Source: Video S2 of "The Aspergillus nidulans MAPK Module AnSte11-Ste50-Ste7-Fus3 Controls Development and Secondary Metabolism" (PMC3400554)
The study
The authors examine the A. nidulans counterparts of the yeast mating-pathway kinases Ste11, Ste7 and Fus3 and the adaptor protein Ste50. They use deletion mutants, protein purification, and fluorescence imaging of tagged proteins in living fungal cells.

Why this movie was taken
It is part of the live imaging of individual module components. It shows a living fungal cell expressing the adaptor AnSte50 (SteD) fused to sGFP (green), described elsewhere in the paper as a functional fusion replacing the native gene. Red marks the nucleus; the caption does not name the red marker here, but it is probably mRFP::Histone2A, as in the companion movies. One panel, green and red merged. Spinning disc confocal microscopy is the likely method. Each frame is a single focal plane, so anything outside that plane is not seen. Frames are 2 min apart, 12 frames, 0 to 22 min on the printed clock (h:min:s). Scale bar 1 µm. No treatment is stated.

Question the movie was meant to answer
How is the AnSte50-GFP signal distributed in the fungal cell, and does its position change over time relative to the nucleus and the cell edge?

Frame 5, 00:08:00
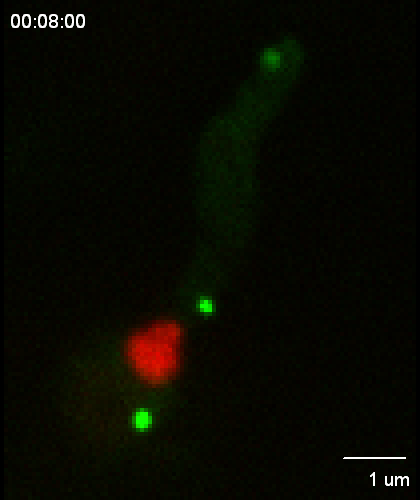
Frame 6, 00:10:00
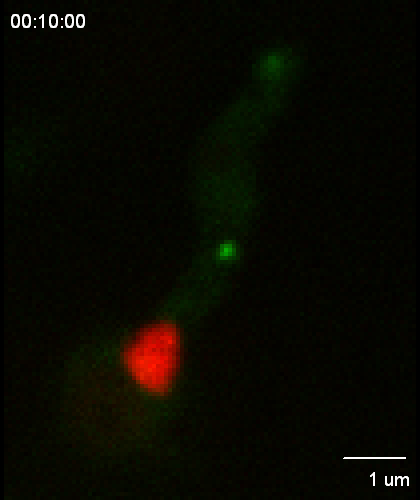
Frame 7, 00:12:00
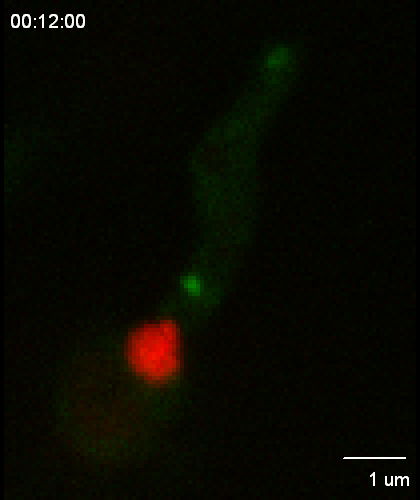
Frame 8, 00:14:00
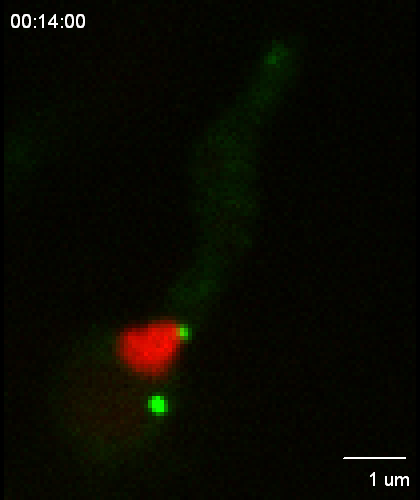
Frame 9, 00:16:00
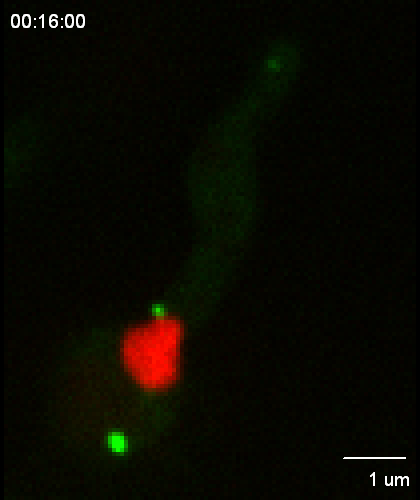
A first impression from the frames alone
Exactly one AnSte50 focus stays near the tube-side of the nucleus for seven consecutive frames, moving as if confined. Seen: from 8 to 20 min every frame has one compact focus on the tube side of the nucleus. My rough readings from the sheets give steps of about 0.5-0.9 µm per 2 min, but only about 0.6 µm net over 12 min. The focus goes out (10 min), in to the nuclear edge (14-16 min) and out again (18-20 min), so distances over 4-6 min are only slightly larger than over 2 min. The notes treat each interval as possible replacement. The constant count of one favours a single long-lived particle, or a regulated single assembly, wandering within a territory beside the nucleus. Inference: it could be tethered to a nucleus-associated microtubule array or to one organelle, visiting the envelope as part of its excursion rather than being delivered there once. Identity across frames is unproven and all distances depend on the printed bar.

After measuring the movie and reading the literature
A signalling-protein dot lingers beside one fungal nucleus
In one young fungal cell a bright dot of a signalling adaptor protein is seen near the same side of the nucleus in 7 of 12 pictures, all in a row, but with two minutes between pictures nobody can tell whether it is one trapped dot or several different ones, and the original paper already shows this dot going to the nucleus and back.

In one germinating Aspergillus nidulans spore, the adaptor AnSte50-GFP is mostly diffuse but also forms bright dots. The first reader noticed one dot always near the tube side of the nucleus from 8 to 20 min. The tests needed to call it one confined particle, seconds-scale stacks and a microtubule marker, cannot be run on this movie.

The observation holds. In 7 of 12 frames, all consecutive, exactly one strong dot lies in the tube base, 0.04-1.47 µm from the nuclear edge by the printed bar. It jumps 0.5-0.9 µm per interval and ends 0.64 µm from its start: out at 10 min, at the nucleus at 14-16 min, out again. The count of one holds for detection thresholds of 15 to 50, but not at 12 or 70. Drift and repeated frames are excluded. The printed bar is doubtful: the dots would be at or below optical resolution, and the figure's bar implies lengths about 2.4 times larger.

Identity is open. A continuously moving particle should trace a shorter path than its shuffled positions; here it does not (p = 0.36). The same test recognises the brightest S4 dot in 9 of 9 windows and the S5 dot in 5 of 8, but fails while the S5 dot waits and on five S1 points. It is weak when steps approach the territory's size, so the null does not prove replacement either, and a mean squared displacement from six or fewer pairs cannot show a tether. The unbroken run favours one particle (post hoc p 0.002-0.05). Against it, no tube dot is present at 6 min, only a blur remains at 22 min, and spore-body dots come and go. I put one wandering particle at about 50% and replacement at about 40%.

Dots near nuclei are common in this module: by eye all five companion movies have them, though none images AnSte50-GFP alone. A regulated count of one is not general; nuclei with two or more dots occur in S3, S4 and S6.

The source paper already uses this dot. Figure 9B arrows it at 4, 8, 10, 14 and 18 min and says AnSte50 moves to the nucleus and bounces back. Figures 5, 6 and 8 show such dots at the nuclear envelope in stills. New here are only three omitted frames, the measured positions, and the caution that the dot had moved outward when the figure's 10 min arrow points inward. In Neurospora, HAM-5/MAK-2 puncta are motile in germlings, and weak HAM-5 puncta mark nuclear envelopes.

Verdict: real in one cell, core published, confinement and tethering untested.

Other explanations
1. Exchange or reassembly: different particles occupy the tube base in turn, or swap with spore-body foci or through the focal plane. About 40%. For: uninformative order test; body foci in frames 3, 4, 5, 8, 9 and absent in 6, 7, 10, 11; steps are about half the whole territory. Against: never two strong tube foci in the seven frames; run statistics above. The order test does not prove it: power is only 6-14% when steps are half a territory or more.
2. True tether to a spindle-pole-body/microtubule array or an organelle. About 8%, mechanism wholly untested. For: MSD does not grow, repeated nuclear contact. Against: at most 6 pairs; shuffled positions give the same; the narrow tube base with the nucleus plugging it confines motion by itself.
3. Regulated single assembly per nucleus. About 2%. Against: zero strong tube foci in frames 1, 2, 4 and 12; several foci per nucleus in S3, S4, S6 and Fig 8C.
4. Artefact (noise, drift, duplicated frames). Rejected: checks.

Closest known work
Nearest: PMC3400554 (source, opened): same cell and focus in Fig 9B; left as new are only the three omitted frames, the measured positions and the caution that identity is unproven. PMC4239118 (opened in passages): Neurospora HAM-5/MAK-2 puncta are motile in germlings, oscillate every 3-5 min, and weak puncta decorate nuclear envelopes; same homologous pathway, different protein, no single confined focus. PMC4238974 (opened in passages): HAM-5-GFP puncta within germlings and near nuclei, tip oscillation about every 4 min. PMC6224500 (opened in passages): A. nidulans HamE-GFP at tip, membrane and nuclear envelope; no tracking in the passages read. PMC7202998 (opened in passages): A. flavus SteD-GFP faint, cytoplasmic, at septa, excluded from nuclei. PMC4148197 (not opened, listing): bidirectional early-endosome motility, a possible carrier; link to AnSte50 untested.

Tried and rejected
Brightness as identity tag: flux varies 2-fold, width varies, two frames saturate. Nuclear-frame correction changes nothing. MSD as proof of confinement: at most 6 pairs per lag, and order is no better than shuffled. Order test as proof of replacement: rejected, low power (7-14% for steps of 0.5-0.8 territory). Its control works on S4 and on moving S5 but fails on waiting S5 and short S1. Uniform placement along the tube: p about 4e-4, but the zone was picked after seeing the data. Threshold dependence: exactly one at 15-50, not at 12 or 70-100. S1 points were partly hand-assigned and include gaps, so used only loosely. A check gave no output and was rerun as a check. Searches turned up no tracking study of AnSte50/SteD foci; they match titles and abstracts only.

